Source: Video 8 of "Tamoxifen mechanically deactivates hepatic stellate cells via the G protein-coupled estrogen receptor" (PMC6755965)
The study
The authors culture primary, culture-activated human hepatic stellate cells, treat them with tamoxifen or other drugs, and test cell mechanics and migration and which receptor is involved. One candidate is GPER, a G protein-coupled estrogen receptor for which tamoxifen is an agonist.

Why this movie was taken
It is one condition of a migration assay on polyacrylamide gels of dual rigidity. The cells were transfected with siRNA against GPER and treated with tamoxifen (5 µM) for 72 h; other movies show control, tamoxifen alone and a GPER agonist. Single panel, greyscale, apparently transmitted light (imaging mode not stated), with no fluorescent marker. A bar below the image marks the gel: soft on the right, stiff on the left, arrow pointing to stiff. The printed clock runs from 00:00 to 06:00, read as hours:minutes, over 25 frames, so about 15 min apart. No scale bar.

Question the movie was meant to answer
How do cells with GPER knocked down and treated with tamoxifen behave on a gel with a stiffness gradient, and do they move in any particular direction?

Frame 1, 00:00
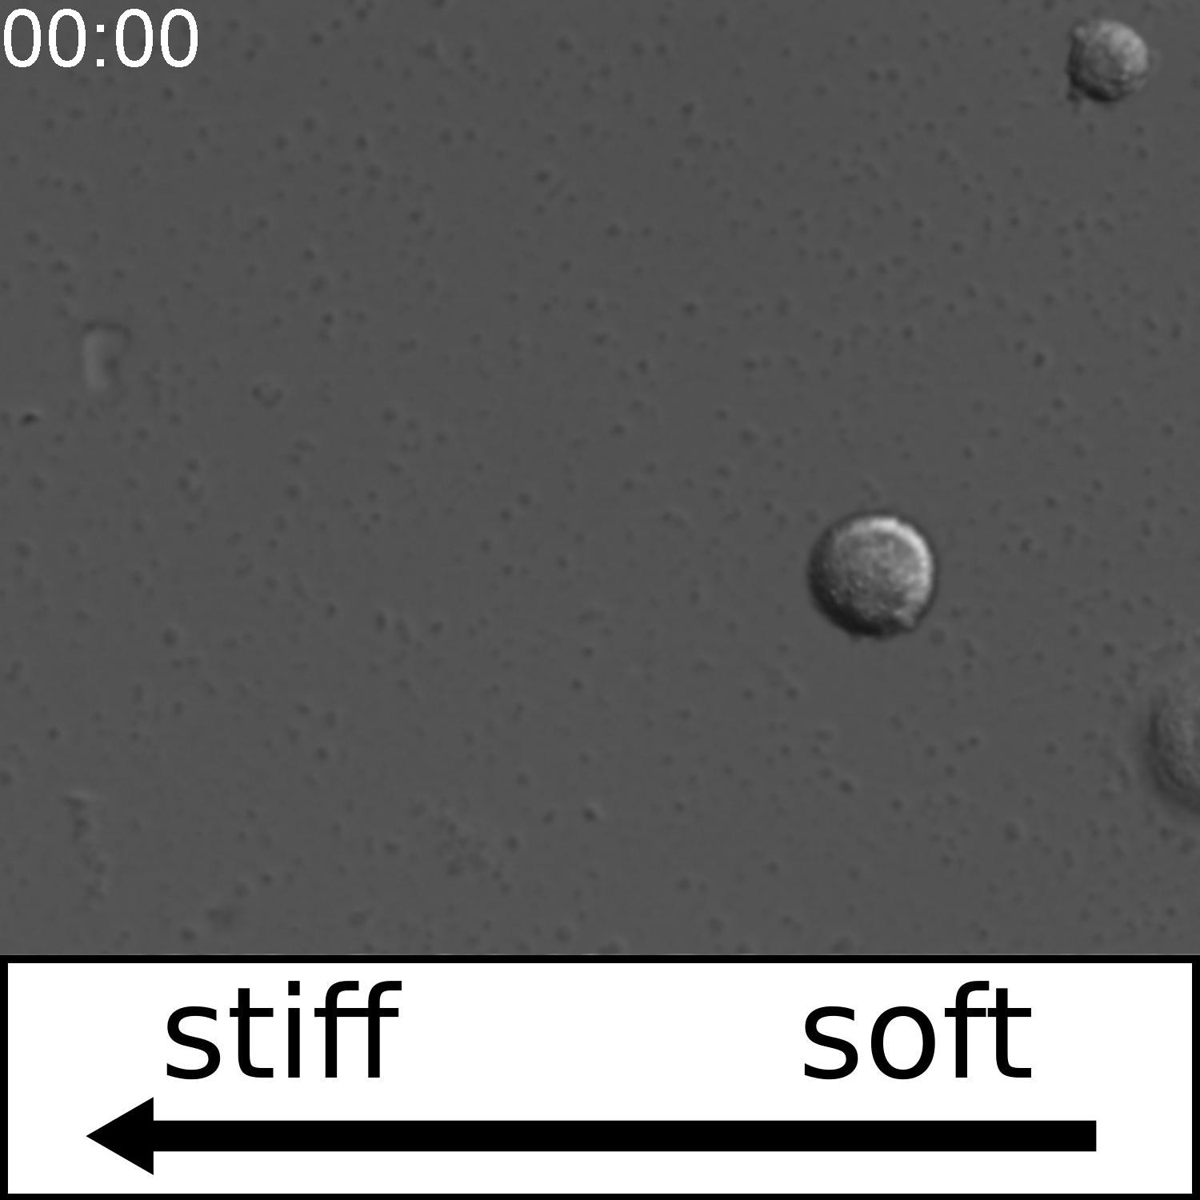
Activated hepatic stellate cells are the liver's contractile, matrix-producing myofibroblasts. In other work, such cells test their substrate by pulling on it: integrins grip the ligand, actomyosin under RhoA control applies force, and adhesions grow where the matrix resists. On a rigidity gradient this can bias protrusion and traction toward the stiffer side, which is durotaxis. The experiment asks whether tamoxifen interferes with this machinery through GPER. If it does, cells with GPER knocked down should keep sensing stiffness and move toward the stiff side despite 72 h of drug. If tamoxifen works by another route, knockdown should not protect them.

At the start, the cells have not polarised. The central cell, on the softer half, is nearly circular with a steep, shaded rim, so it stands tall with its cortex rounded up, and it shows no lamellipodium or trailing tail. A small bump on its edge may be a bleb or an early protrusion. A smaller cell with a rougher outline may be less healthy, and a third, out of focus, is cut off at the soft edge. Rounding probably reflects recent plating, since spreading takes time, but weak adhesion to soft gel, division or poor viability could look the same. Direction cannot be judged yet.

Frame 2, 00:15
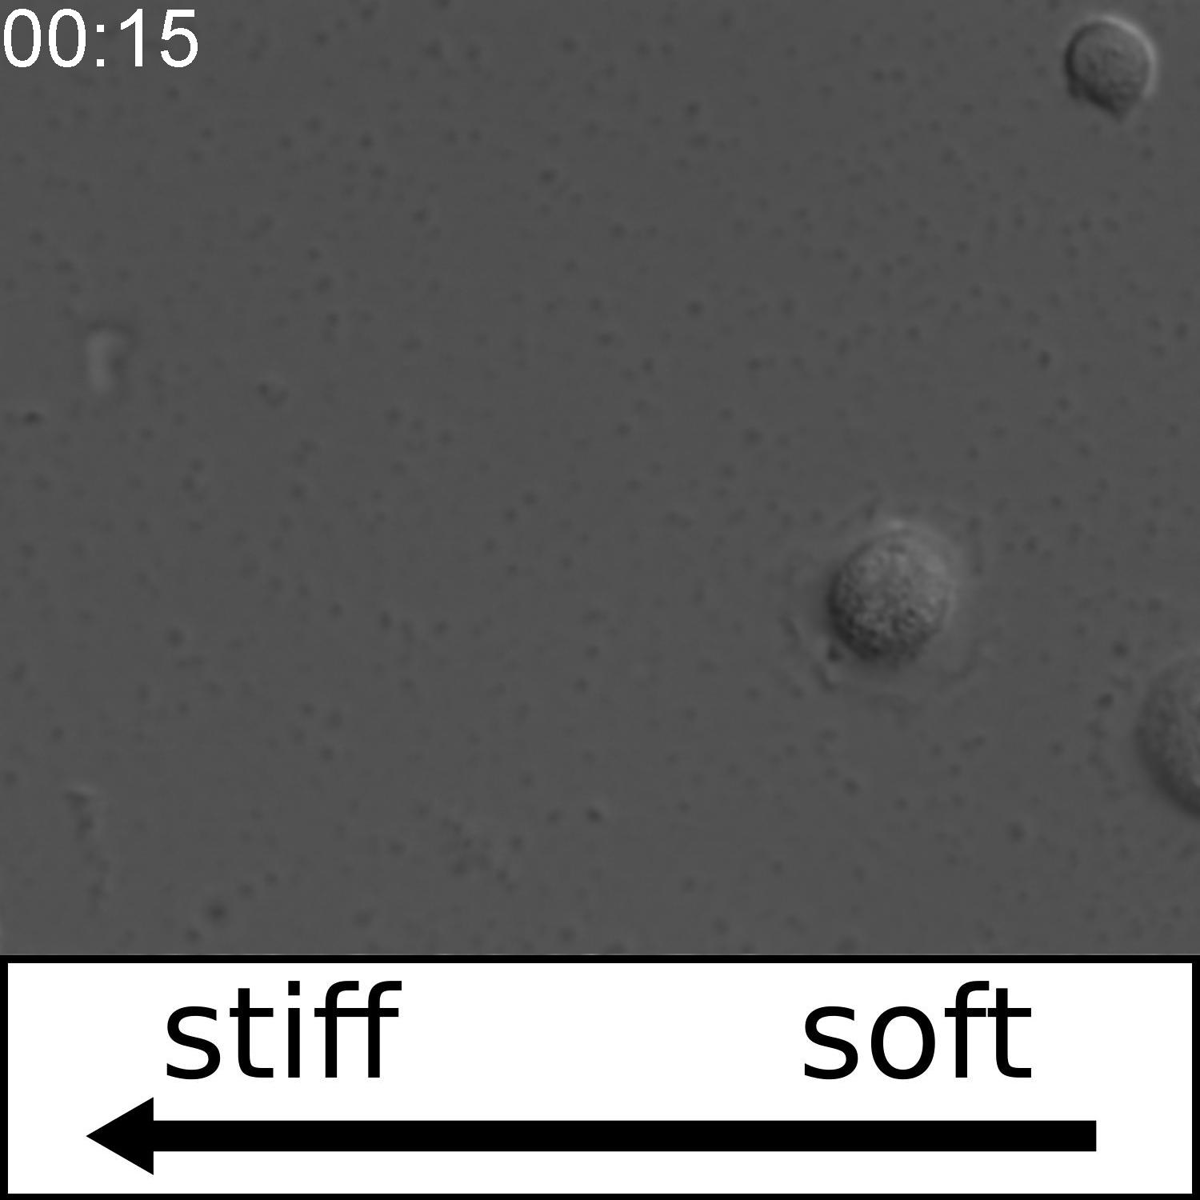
The central cell has begun to spread. A thin, faint skirt now surrounds its granular body on most sides, reaching out by a fraction of the body's diameter, where the earlier cortex ended in a bare, steep rim. A sheet this flat forming within 15 minutes is probably a lamellipodium, pushed out by branched actin and held down by new integrin adhesions. This favours recent plating over division or poor viability as the reason for the rounding. The cell can therefore attach to soft gel despite tamoxifen, though without a control that does not show that GPER loss is protective.

The skirt is nearly all-round, with its margin clearest on the stiff-facing and lower sides, so this is early isotropic spreading rather than polarity. The body has shifted slightly away from the stiff side, too little to count as migration. The small cell stays round with one blunt point and no skirt; its smoother look may partly reflect a focus change.

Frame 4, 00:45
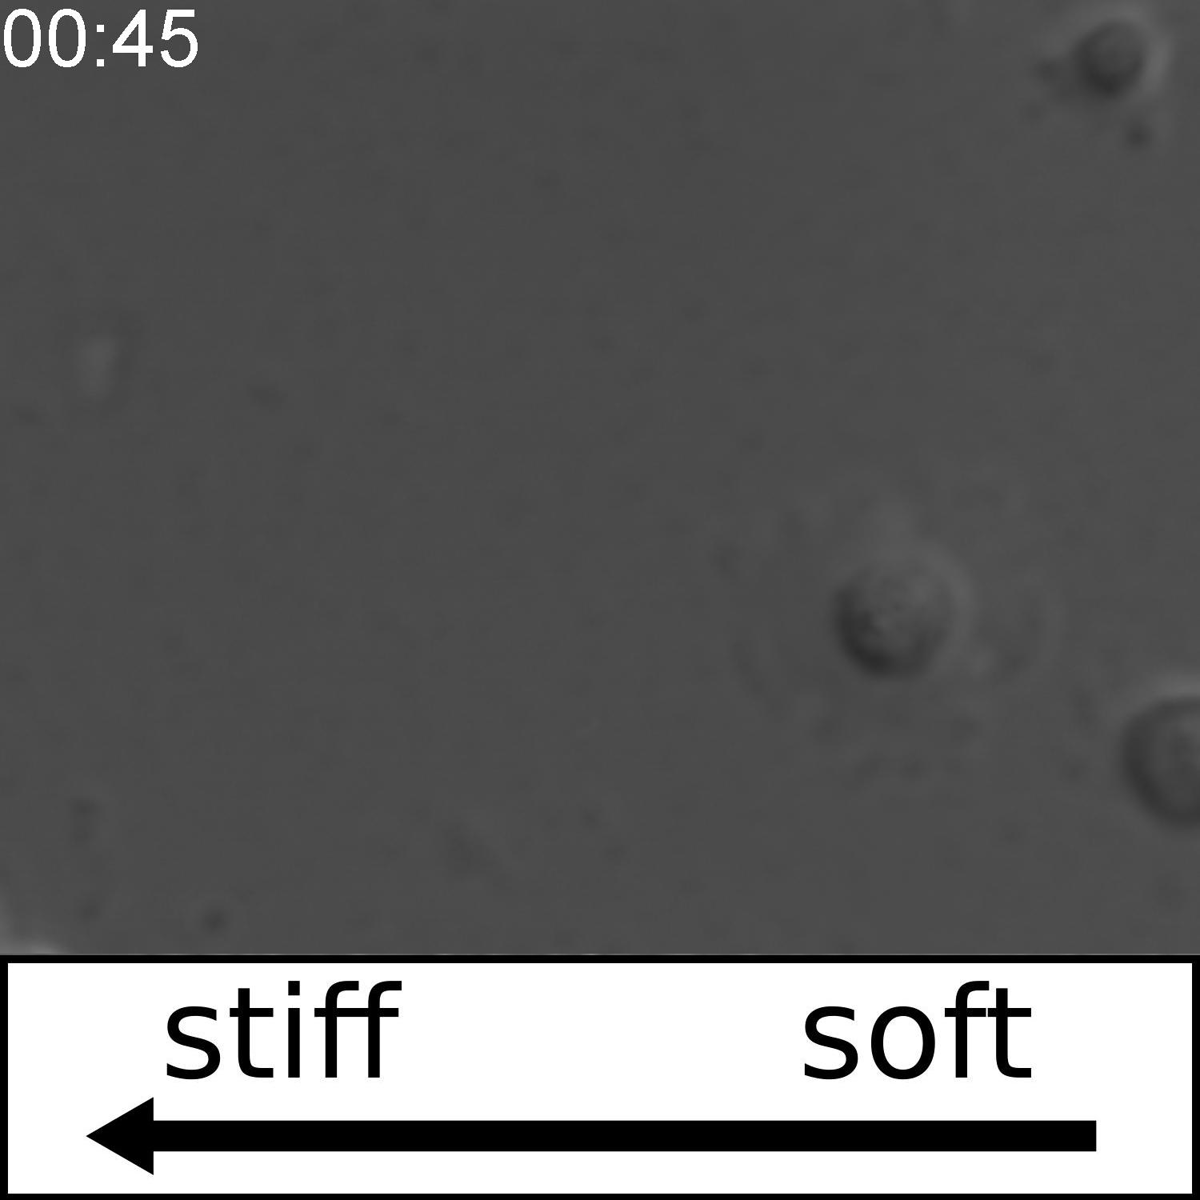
The central cell is probably still spreading in all directions, moving membrane and actin into a wider, thinner sheet before it commits to a front and rear. By 00:45 a faint, broken outline lies farther from the body than the 00:15 skirt did, on both the stiff- and soft-facing sides and below. Loss of focus blurs this margin and may exaggerate its width. If the sheet is real, adhesions are forming on soft gel without a clear stiffness bias. The body has shifted slightly across the gradient, with almost no net movement along it, so there is no durotaxis yet.

The small cell now has short, dark projections on its stiff-facing and lower sides, which began to show at 00:30. They are probably early protrusions probing the gel, though blebs or fragments shed by an unhealthy cell remain possible. The cell at the soft edge stays rounded with no visible skirt, so spreading is not synchronous. Another rounded cell came into view at the stiff-side lower corner at 00:30 and is still just visible there, too little of it to judge direction.

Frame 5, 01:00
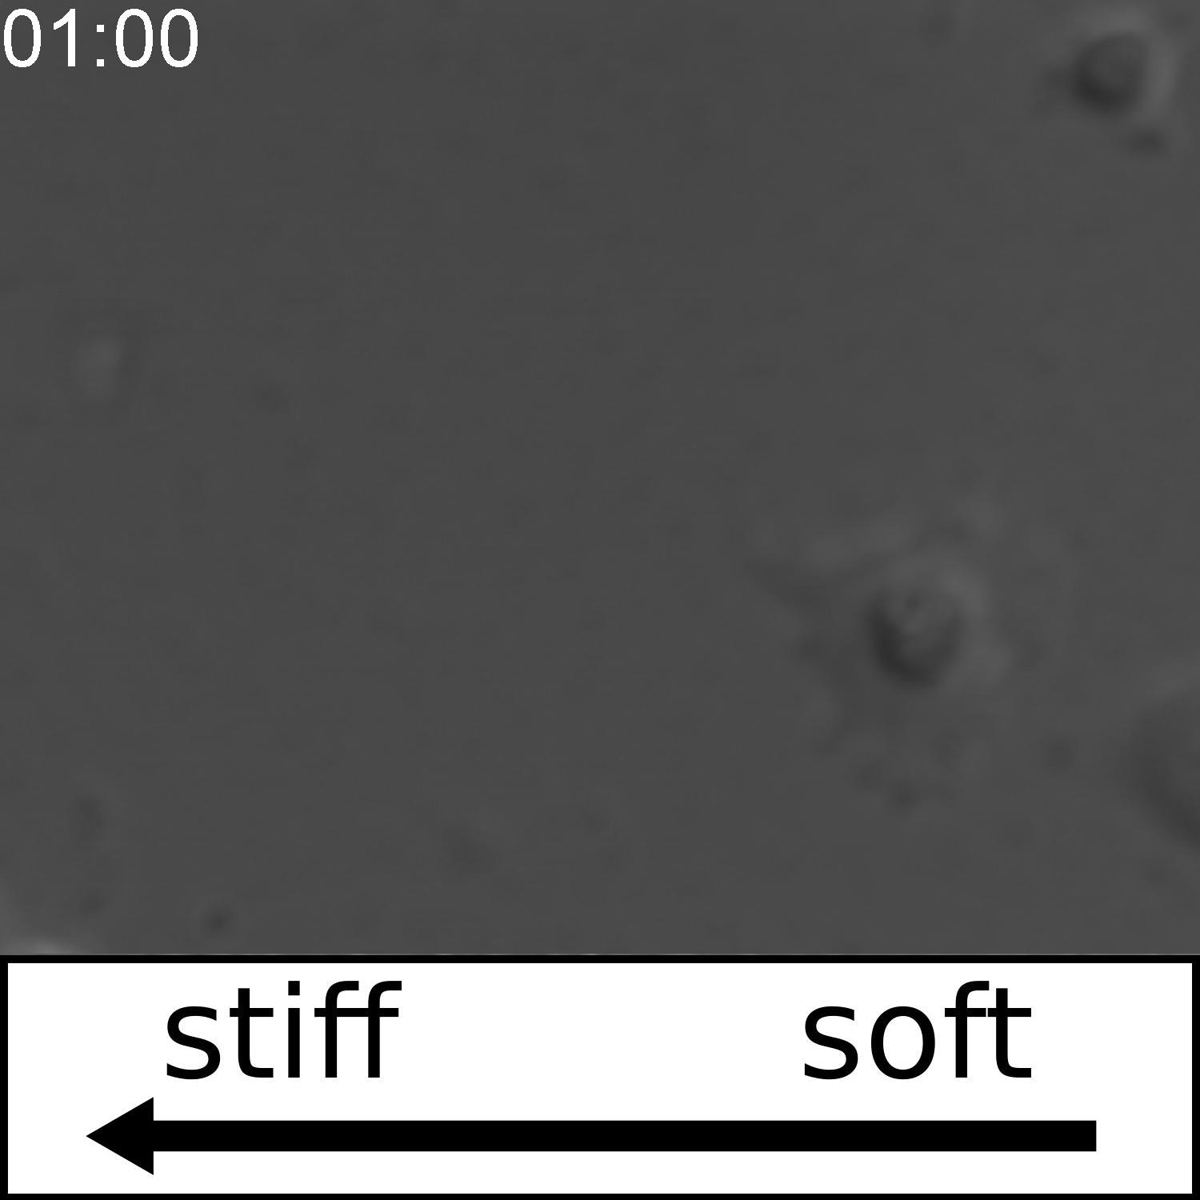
The central cell is flattening further and beginning to lose its radial symmetry. Its raised body is narrower than at 00:45, probably because membrane and cytoplasm are passing into the surrounding sheet. The sheet is now clearer, which supports the earlier reading of real spreading. Its margin has changed from a faint arc to an uneven outline, with a pointed extension on the stiff-facing upper side and a ragged lower edge. In other spreading cells, such a change comes when actomyosin pulls between discrete adhesions, so the margin holds at some points and draws in between them.

The stiff-facing extension could be early rigidity sensing, but the body has shifted slightly toward the soft side, so the cell is not yet migrating up the gradient.

The cell at the soft edge has lost its steep rim, through flattening or defocus. The small cell stays rounded and keeps its lower projection. The stiff-side corner cell is still only partly visible.

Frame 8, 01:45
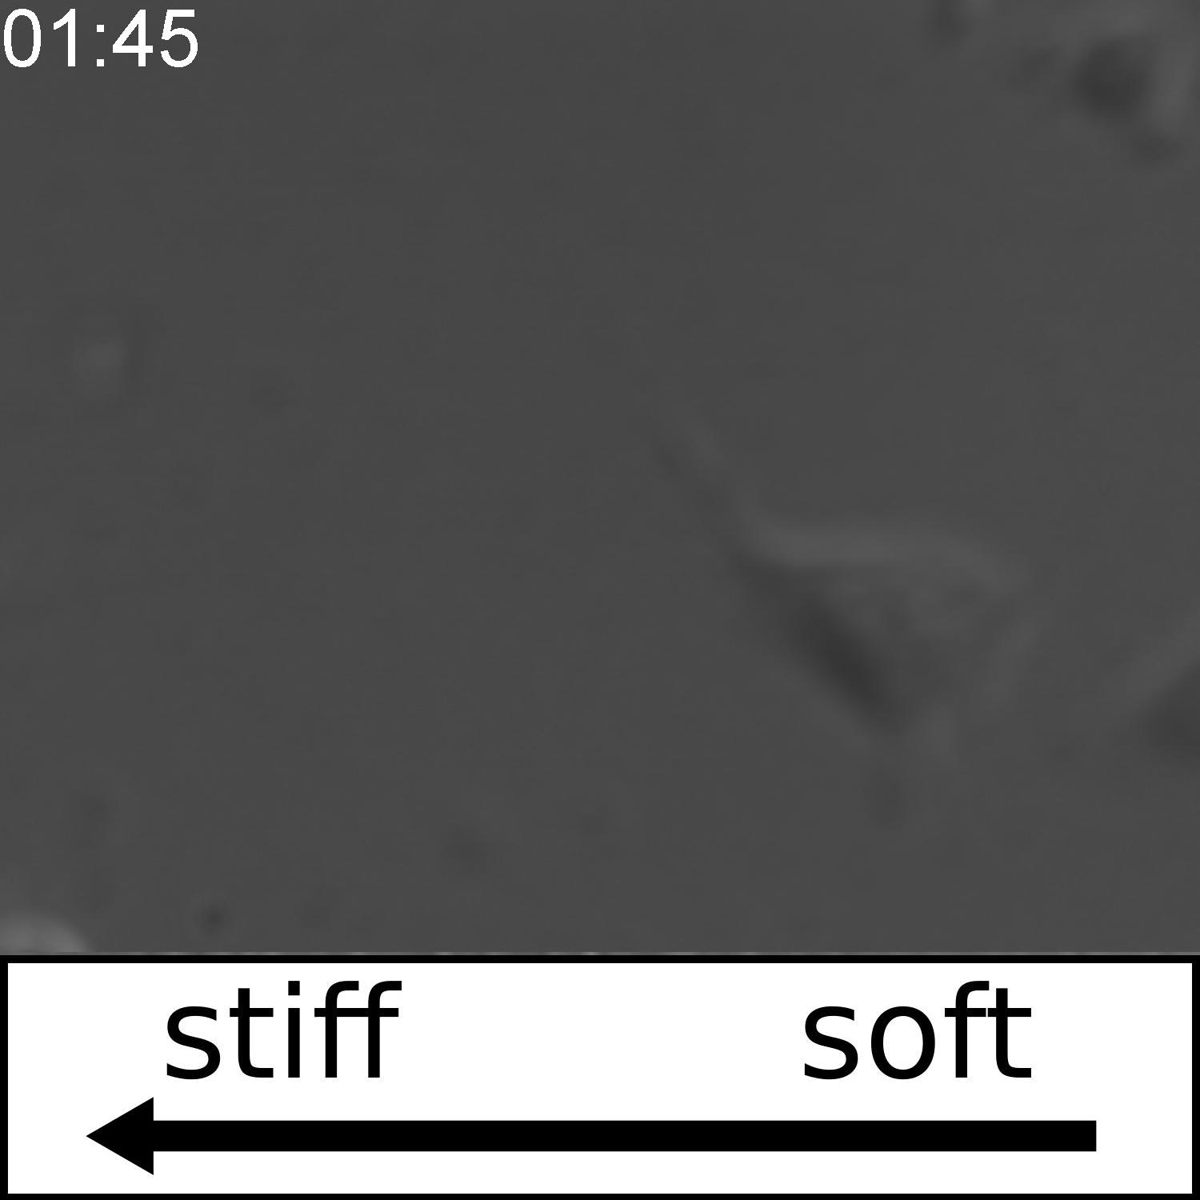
The central cell has polarised, and its main axis now points obliquely toward the stiff side. By 01:15 its raised body had flattened and the ragged sheet had resolved into a triangle with drawn-out corners, probably as actomyosin cables pulled the margin smooth between adhesions. The corner noted at 01:00 then grew into a thin process, steadily lengthening toward stiff gel through 01:45. The lower arm was most distinct around 01:30; by 01:45 its shaft is thin and faint but its tip has not moved, so that adhesion has probably held while the arm emptied of cytoplasm or went out of focus. The stiff-facing flank has become thicker and straighter, judging by its deeper relief shading, while the soft-facing corner has drawn in slightly.

This fits stiffness-biased protrusion, and the cell evidently keeps contractility despite tamoxifen. But net displacement is still small, and one cell could polarise this way by chance.

The soft-edge cell now shows a straight, slanted margin instead of a round one, so it is probably spreading too. The small cell's outline is broader and uneven, perhaps early spreading, though defocus blurs it.

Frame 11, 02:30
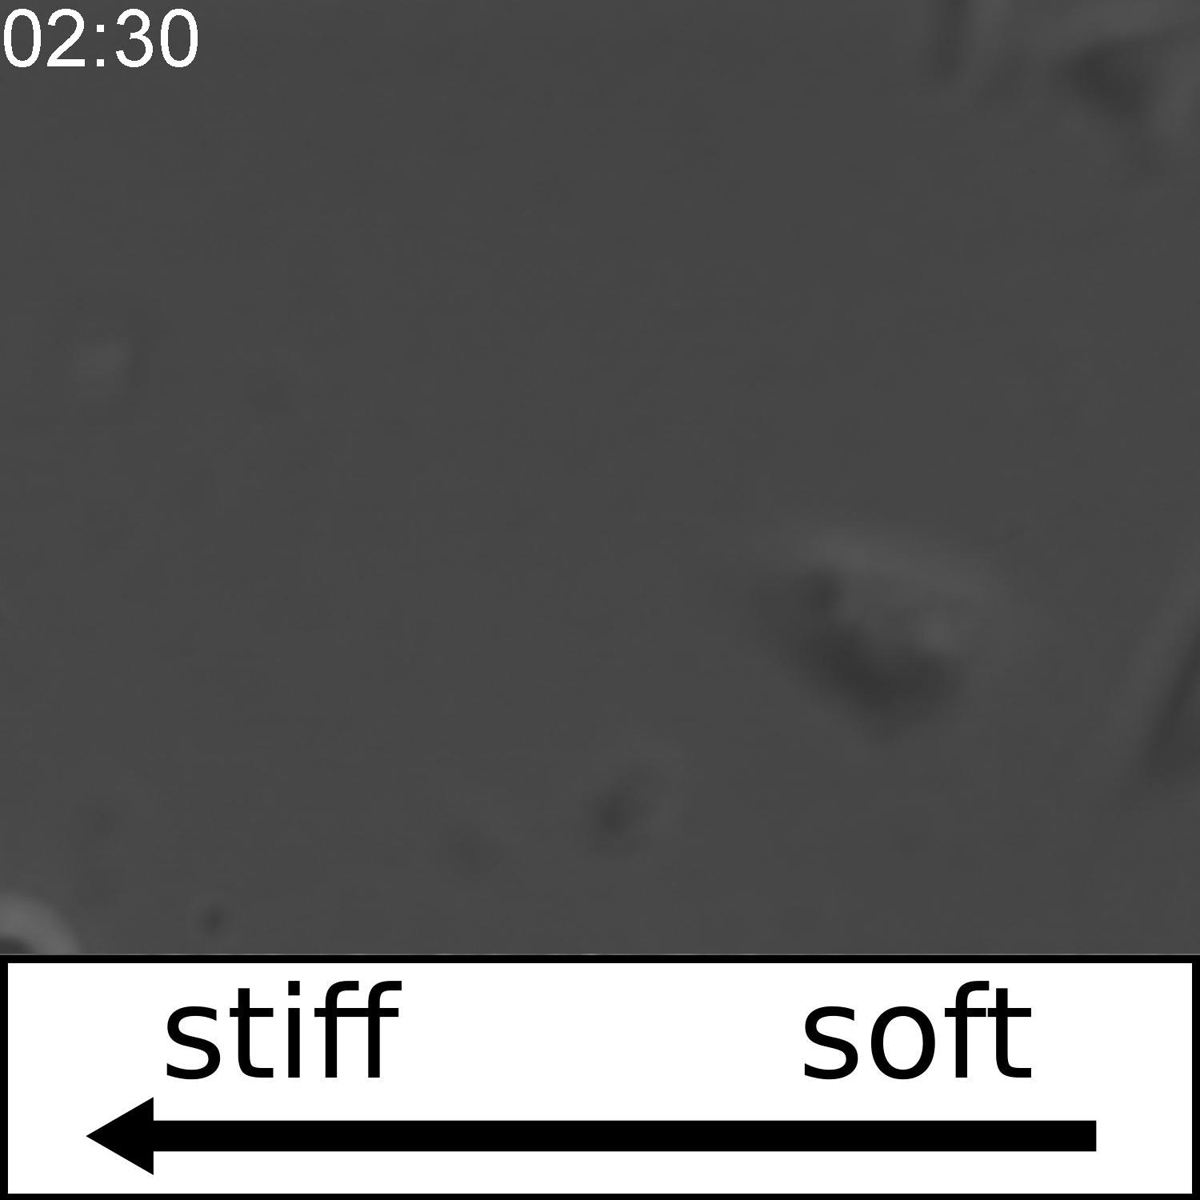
The central cell has lost its hold at both ends and collapsed back to a compact body, so its bid toward stiff gel did not become movement. At 02:00 it was still reaching: the stiff-facing process was slightly longer and steeper, and the thin, faint lower process reached almost half a rounded-cell diameter beyond its 01:45 tip. By 02:15 both were gone, and a raised lump sat at the corner where the upper process had joined, probably cytoplasm and membrane pulled in on retraction. Contraction likely outpaced adhesion strength, as soft gel can allow. The body stayed nearly in place, so the protrusion gave no traction toward the stiff side. The blur at 02:30 could hide a thin new process, but not explain the earlier loss.

This weakens the durotaxis reading without excluding repeated probing. The soft-edge cell has a longer, steeper straight margin, so it is probably elongating across the gradient. The small cell in the upper soft corner has lost its roundness and become broad and angular, so it is spreading too. A compact object, absent before 02:00, now lies on the gel on the stiff-facing side of the central cell; arriving so abruptly, it is probably debris or an unattached cell that settled there.

